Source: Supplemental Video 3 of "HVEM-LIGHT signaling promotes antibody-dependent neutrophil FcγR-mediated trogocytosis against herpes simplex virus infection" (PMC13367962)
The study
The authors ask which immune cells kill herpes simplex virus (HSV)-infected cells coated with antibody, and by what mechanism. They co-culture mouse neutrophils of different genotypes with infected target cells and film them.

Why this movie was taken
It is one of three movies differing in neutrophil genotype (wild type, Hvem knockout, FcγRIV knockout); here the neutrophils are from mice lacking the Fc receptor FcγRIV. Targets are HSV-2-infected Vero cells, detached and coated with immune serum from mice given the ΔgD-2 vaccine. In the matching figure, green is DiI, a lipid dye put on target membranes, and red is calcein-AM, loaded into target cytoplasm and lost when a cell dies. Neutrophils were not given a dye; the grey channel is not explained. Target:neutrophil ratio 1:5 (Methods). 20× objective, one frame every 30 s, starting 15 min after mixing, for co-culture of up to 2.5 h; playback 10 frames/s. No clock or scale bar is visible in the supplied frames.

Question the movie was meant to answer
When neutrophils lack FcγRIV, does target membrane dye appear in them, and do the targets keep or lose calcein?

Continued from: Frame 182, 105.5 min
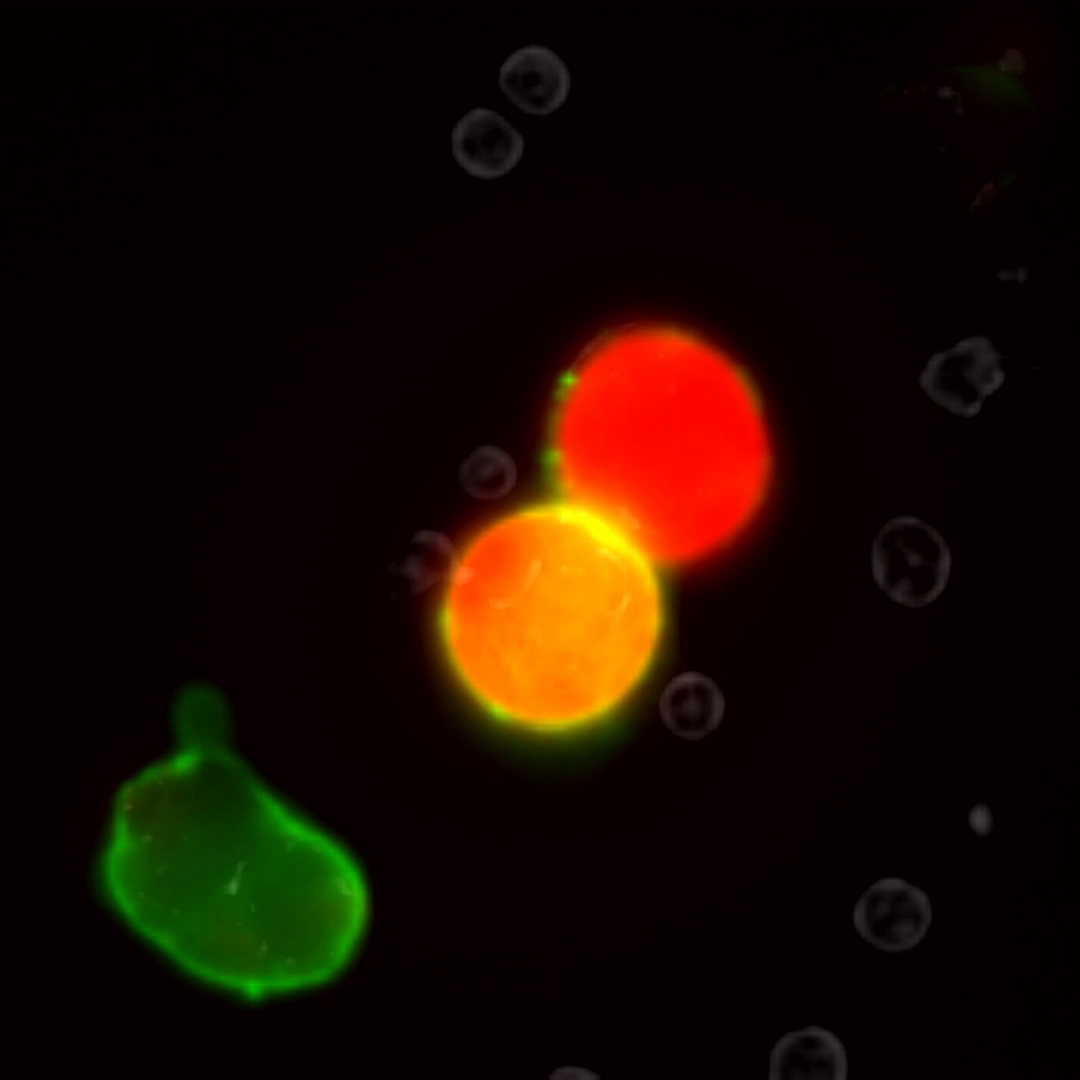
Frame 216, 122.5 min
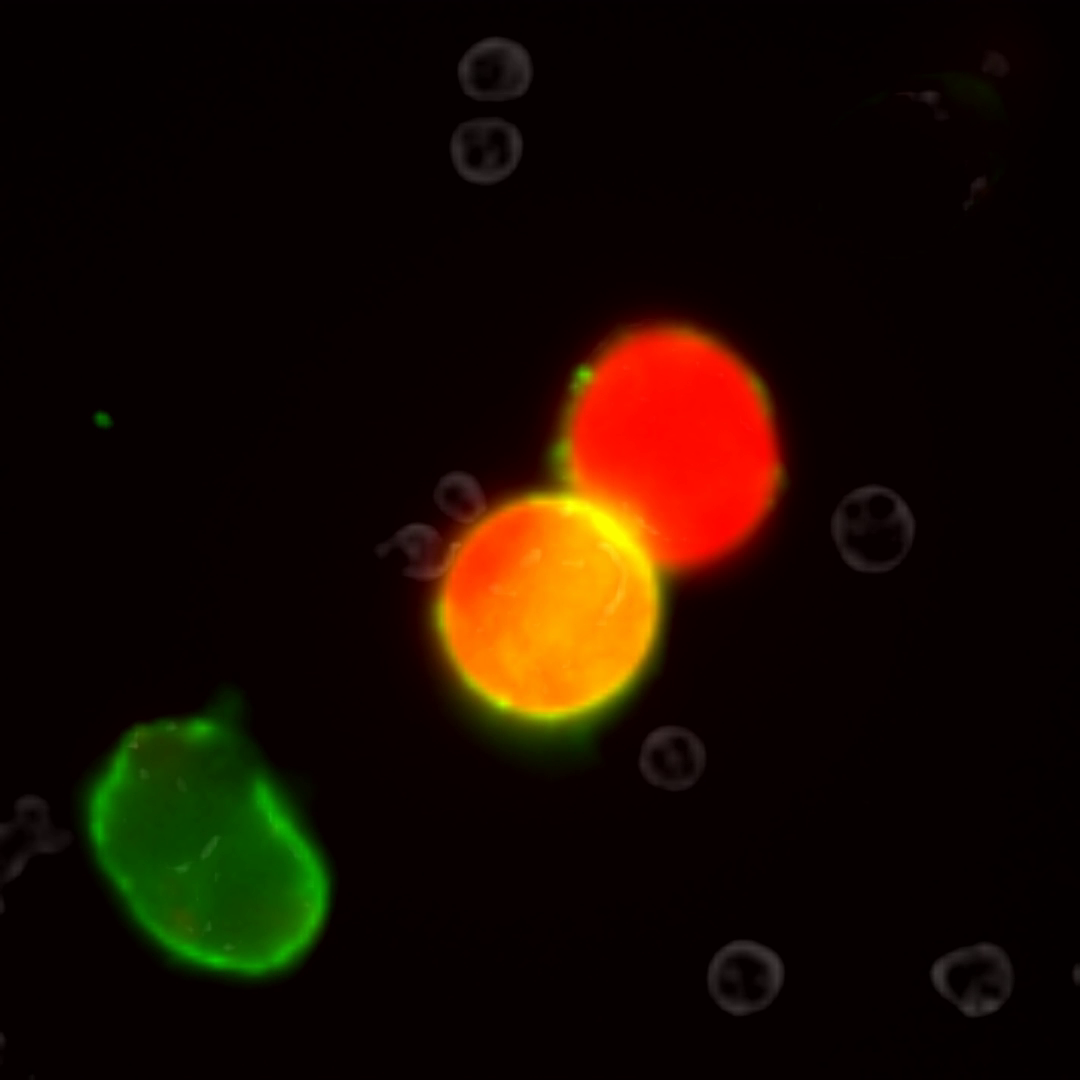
A second, smaller and rounder cell now drifts in beside the neutrophil on the DiI-rich target, yet there is no visible damage. The long-term FcγRIV-deficient visitor, more than an hour after entering the cleft, keeps cycling between compact and stretched shapes. It draws slightly outward at 114 min, reaches onto the rim with a trailing tail at 117 min, then gathers its body against the edge with its tail still outward. It therefore retains working motility and probably residual adhesion.

The companion lies beside the cleft until 117 min, overlaps the rim by 119.5 min, then shifts along it to lie next to the visitor. It stays nearly round throughout, at most slightly oval, and its short displacements resemble the wandering of other round cells here, so drift or jostling explains its arrival as well as crawling does. Neither cell clearly carries DiI. Both live targets keep their calcein.

A free DiI-positive speck appears at 117 min and others come and go, well away, to 122.5 min. With no neutrophil carrying them, they are probably drifting membrane debris of unknown origin, not evidence of trogocytosis.

The calcein-poor target turns and its bleb looks shorter and fainter, through retraction or loss of focus. A branched neutrophil comes near it without clear contact.

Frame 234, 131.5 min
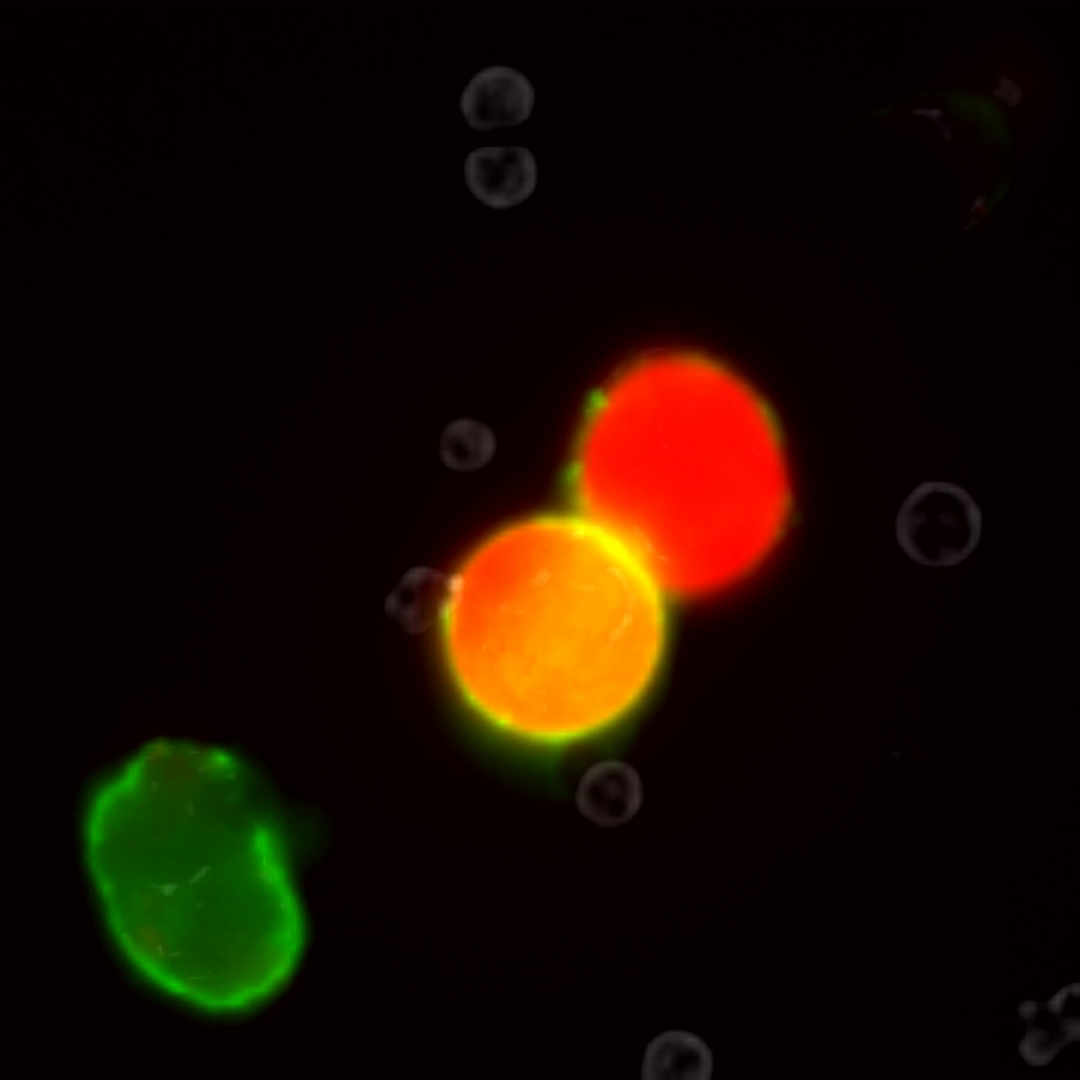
The long-term FcγRIV-deficient visitor anchors itself by a small foot, while the small round companion comes away, so prolonged contact still yields no visible killing. By 124 to 127 min the visitor's body lies outside the rim, joined to the DiI-rich target by a narrow neck. From 128.5 min it rounds up closer, with the tip still at the edge. Holding on through these shape changes suggests a focal attachment, probably integrins or FcγRIII, firmer than the weak, renewable adhesion I described earlier, but not a broad synapse.

A small pale spot appears at this tip from 123 min and recurs to the end. It shows the same unlabelled contrast as the neutrophil's body, so it is the dense foot overlapping the target rather than a piece of DiI-labelled membrane; a nibble too small to see cannot be excluded.

The companion lies off the rim by 124 min, nears the cleft at 128.5 min, then separates again without clear DiI.

Both live targets keep calcein, so neither has lysed, but they no longer match in shape. The DiI-rich target, the one under attention, is still round, whereas the DiI-poor target has been lengthening slowly and is now about 1.16 times as long as wide. No neutrophil is working on it now, so infection, its contact with the neighbour or slow tilting is a likelier cause than attack.

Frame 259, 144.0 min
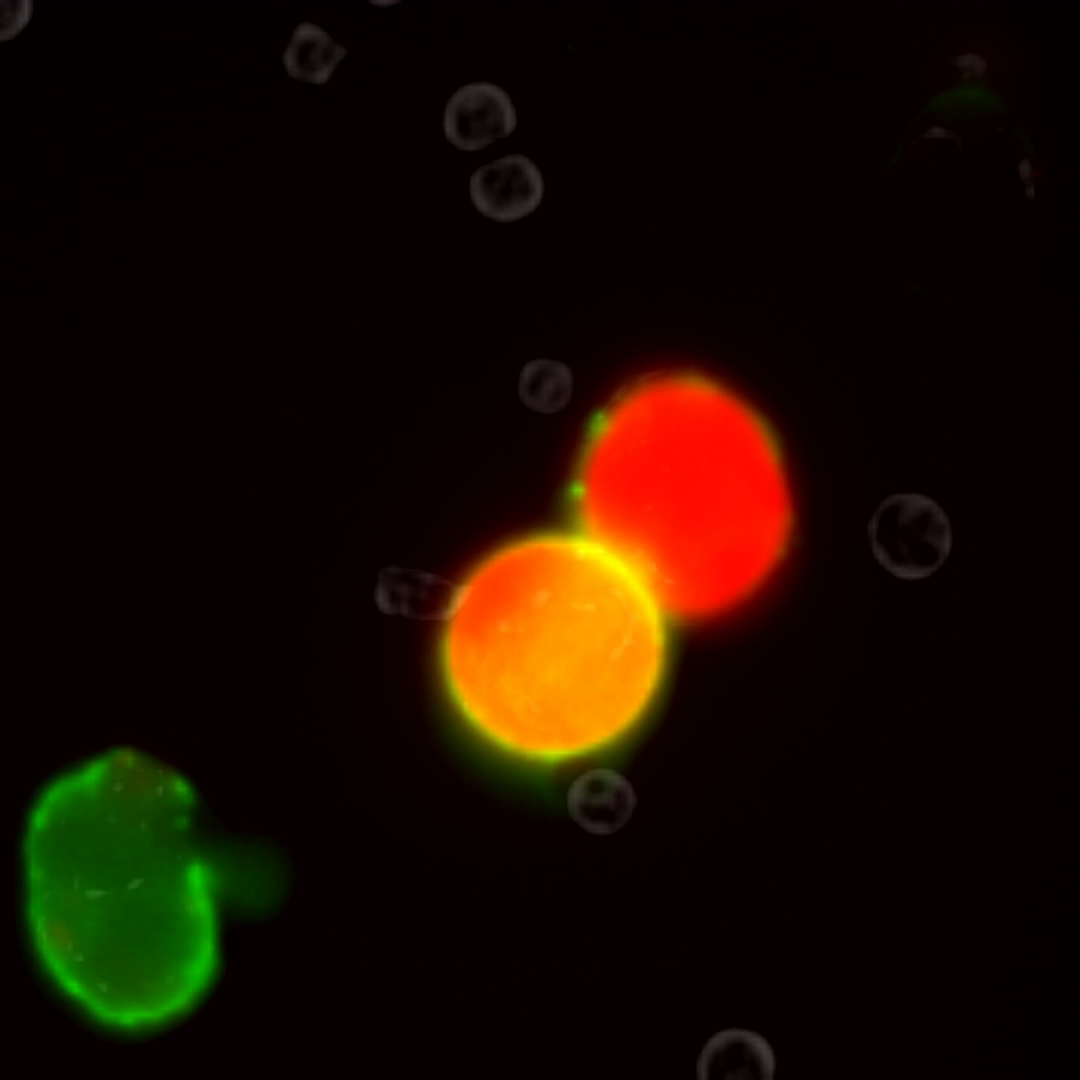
The long-term FcγRIV-deficient visitor stays at the DiI-rich target, now about 85 minutes after entering the cleft, and still produces no visible lysis. It stretches away from the rim at 133.5 to 135.5 min, gathers closer by 138 min, trails a tail outward at 142 min, then lies elongated with one end over the edge. Its tip keeps its place while the body reshapes, supporting focal adhesion, probably through integrins or FcγRIII. The pale spot at that tip dims after 135.5 min without DiI appearing in the neutrophil, as expected of a dense foot drawing back.

The companion briefly flattens into an oval beside the cleft at 134.5 to 135.5 min, the best sign yet that it can change shape, then moves up beside the DiI-poor target, round again and without clear DiI. Both live targets keep calcein; the DiI-poor one remains elongated.

Free DiI specks pass close to the visitor between 132.5 and 138 min and are carried off by 140 min without sticking to it or being taken up; their origin is unknown. A DiI spot attached to the DiI-rich target's lower rim slides roughly 20° toward the visitor between about 135 and 139 min while the target itself scarcely turns. Membrane flow or a loosely held fragment could do this, and the spot does not enter the neutrophil.

The calcein-poor target's bleb is clear again, so its earlier fading was more likely rotation or focus than retraction.

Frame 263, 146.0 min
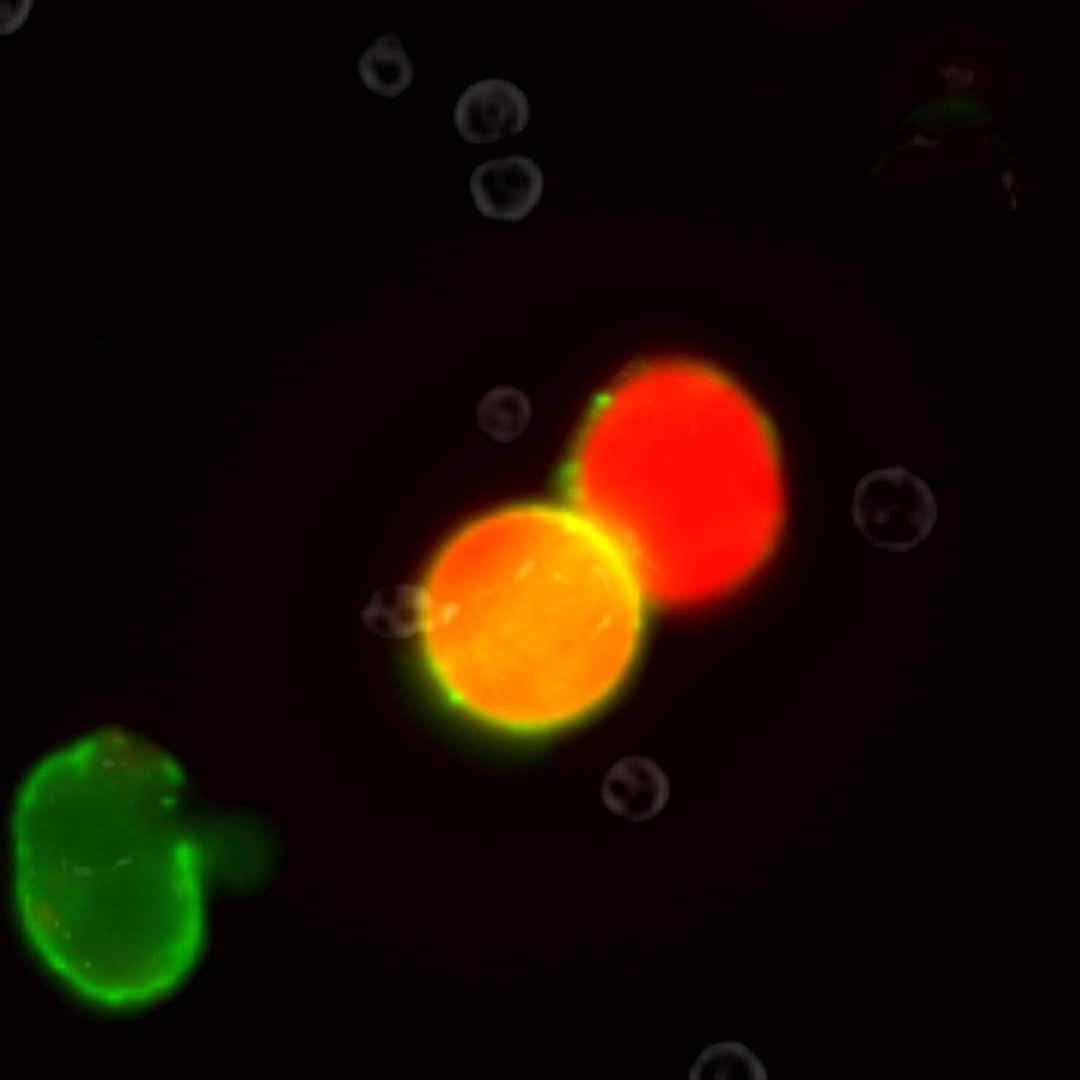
The long-term FcγRIV-deficient visitor shifts its grip along the DiI-rich target but still does not kill it. It gathers over the rim at 144.5 min and stretches again. Its body then slides along the edge, and by 146 min its tip has followed. The target turns the opposite way, by about 8° between 145.5 and 146 min, so the neutrophil has moved roughly three-quarters of its own diameter over the target's surface rather than being carried with it. This is crawling: the focal attachment that held for some 20 minutes is released and remade, still probably through integrins or FcγRIII. The opposite turn could be the neutrophil pushing the target surface past itself, but one half-minute step cannot exclude a local current.

Pale spots reappear where its front overlaps the target. They lack distinct DiI and share the neutrophil's unlabelled contrast, so they are overlaid cell structure rather than uptake. The DiI spot on the target's rim away from the visitor dims at 145 min and sharpens again at 146 min; it has been on this rim throughout, so this is focus rather than new membrane arriving. The free speck at 145.5 min is separate from it.

The companion moves away from the DiI-poor target, and a round cell beneath the pair separates, both without clear DiI. Both live targets retain calcein, so neither has lysed.

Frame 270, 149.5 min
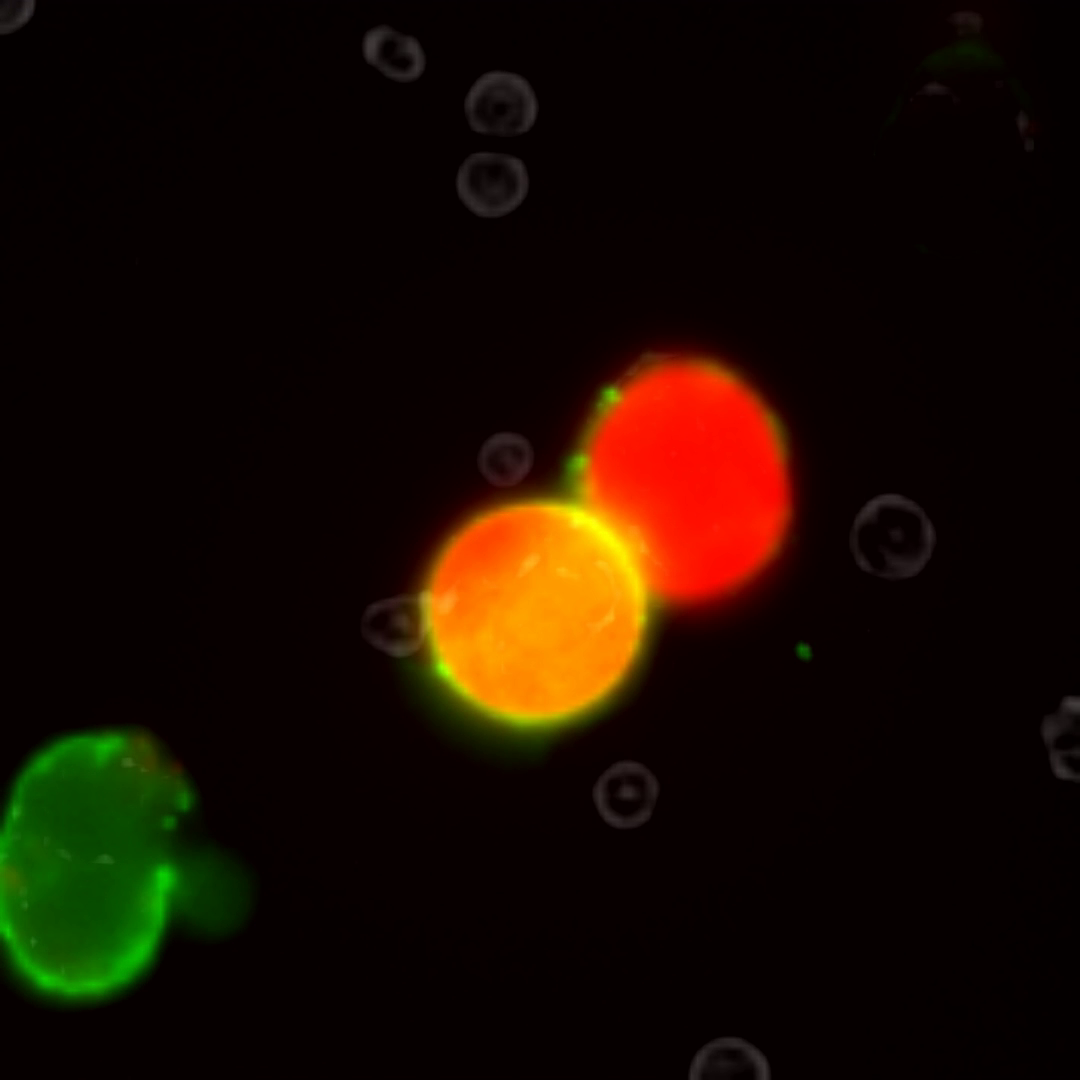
Near the end of the 2.5 h co-culture, the long-term FcγRIV-deficient visitor is still working at the DiI-rich target without visible killing, about 90 min after it entered the cleft. It spreads outward at 146.5 to 147 min, gathers over the rim by 148.5 min, then draws its body out again, leaving a narrow tip at the edge. This repeated grip and release fits residual adhesion, probably through integrins or FcγRIII, without a stable synapse.

The DiI spot on that rim persists and shifts toward the visitor while the pair barely rotates, so it is probably attached to the target, not a passing focus effect or drifting speck. Membrane movement or target tilt could shift it; it does not enter the neutrophil. The companion returns toward the cleft without clear contact, and another free DiI speck appears away from any neutrophil.

Both targets retain calcein. This fits an FcγRIV requirement for killing, but one pair without the wild-type comparison cannot prove it, and undetectably small bites remain possible.

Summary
Serum IgG on HSV-2-infected cells should engage neutrophil Fcγ receptors. In antibody-coated tumour cells, neutrophil killing relies on membrane biting (trogocytosis), started by Fc receptors together with CD11b/CD18 integrin (PMC10742634). Here the neutrophils lack FcγRIV, and this attack does not visibly develop. At 15 min, two touching targets are alive and calcein-filled; two others already have little or no calcein, so their deaths are uninformative. One neutrophil probes the DiI-rich target from about 27 min and leaves by 34.5 min. Both live targets have visitors by 47 to 51.5 min. One neutrophil enters their cleft by 59 min, then remains at the DiI-rich target until 149.5 min, stretching, rounding, briefly backing off and sliding along the rim. Another lingers within about a diameter of the DiI-poor target until about 102 min, lowering a foot to its rim several times, and others touch and leave. Residual adhesion, perhaps through integrins or FcγRIII, probably supports the long contact. Both targets keep their calcein, and no neutrophil clearly acquires DiI.

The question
Neither part of the attack is seen. Both initially live targets keep calcein from 15 to 149.5 min, despite roughly 90 min of nearly continuous attention to one of them, and a calcein-bright target glimpsed at the field edge between about 25 and 67 min is still bright when last seen. No neutrophil clear of the targets carries measurable DiI, and the long-term visitor is no greener than the target's own glow; the pale spots at its foot (123 to 149.5 min) have the unlabelled cell's contrast, not DiI. The companion movies show what failure is being compared with. With wild-type neutrophils, the one calcein-filled target in full view loses almost all its calcein within a single 30 s step at about 39 min, some 2.5 min after a neutrophil reaches it, and strongly DiI-positive cells then sit on it. With Hvem-knockout neutrophils, one of two such targets loses calcein at about 118.5 min and the other keeps it. This fits an FcγRIV requirement, but each movie has only one or two informative targets, and this field is less crowded with neutrophils. Calcein is saturated on screen, so slow partial leakage would be hidden, as would very small bites; overlap cannot prove membrane contact.

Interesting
1. One neutrophil stays with an antibody-coated target for about 90 min without FcγRIV, holding nearly the same patch of its rim for long stretches, so holding on and killing may be separable steps. The persistence is clear; its molecular basis is a guess. Blocking CD11b/CD18 or FcγRIII, and using non-immune serum, would test it.

2. Some neutrophil-like cells crawl and reshape continually while others stay round and mostly drift, including the small cell that joins the long-term visitor between about 117 and 131 min. They may differ in activation, adhesion or viability, or some may not be neutrophils. I am confident of the difference, not its cause. Ly6G and viability staining with single-cell tracking would help.

3. Targets deform and perhaps shed membrane without neutrophil attack. The calcein-poor target bears a bleb with no neutrophil against it (149.5 min). The DiI-poor live target lengthens slowly from nearly circular to about 1.17 times as long as wide, mostly after 80 min, while keeping calcein and continuing after its neutrophil leaves. Free DiI specks drift past from as early as 17 min until the end. Infection, detachment, contact between targets or tilting could cause these, and neutrophils picking up such debris could mimic trogocytosis. Imaging infected and uninfected targets alone would test it.

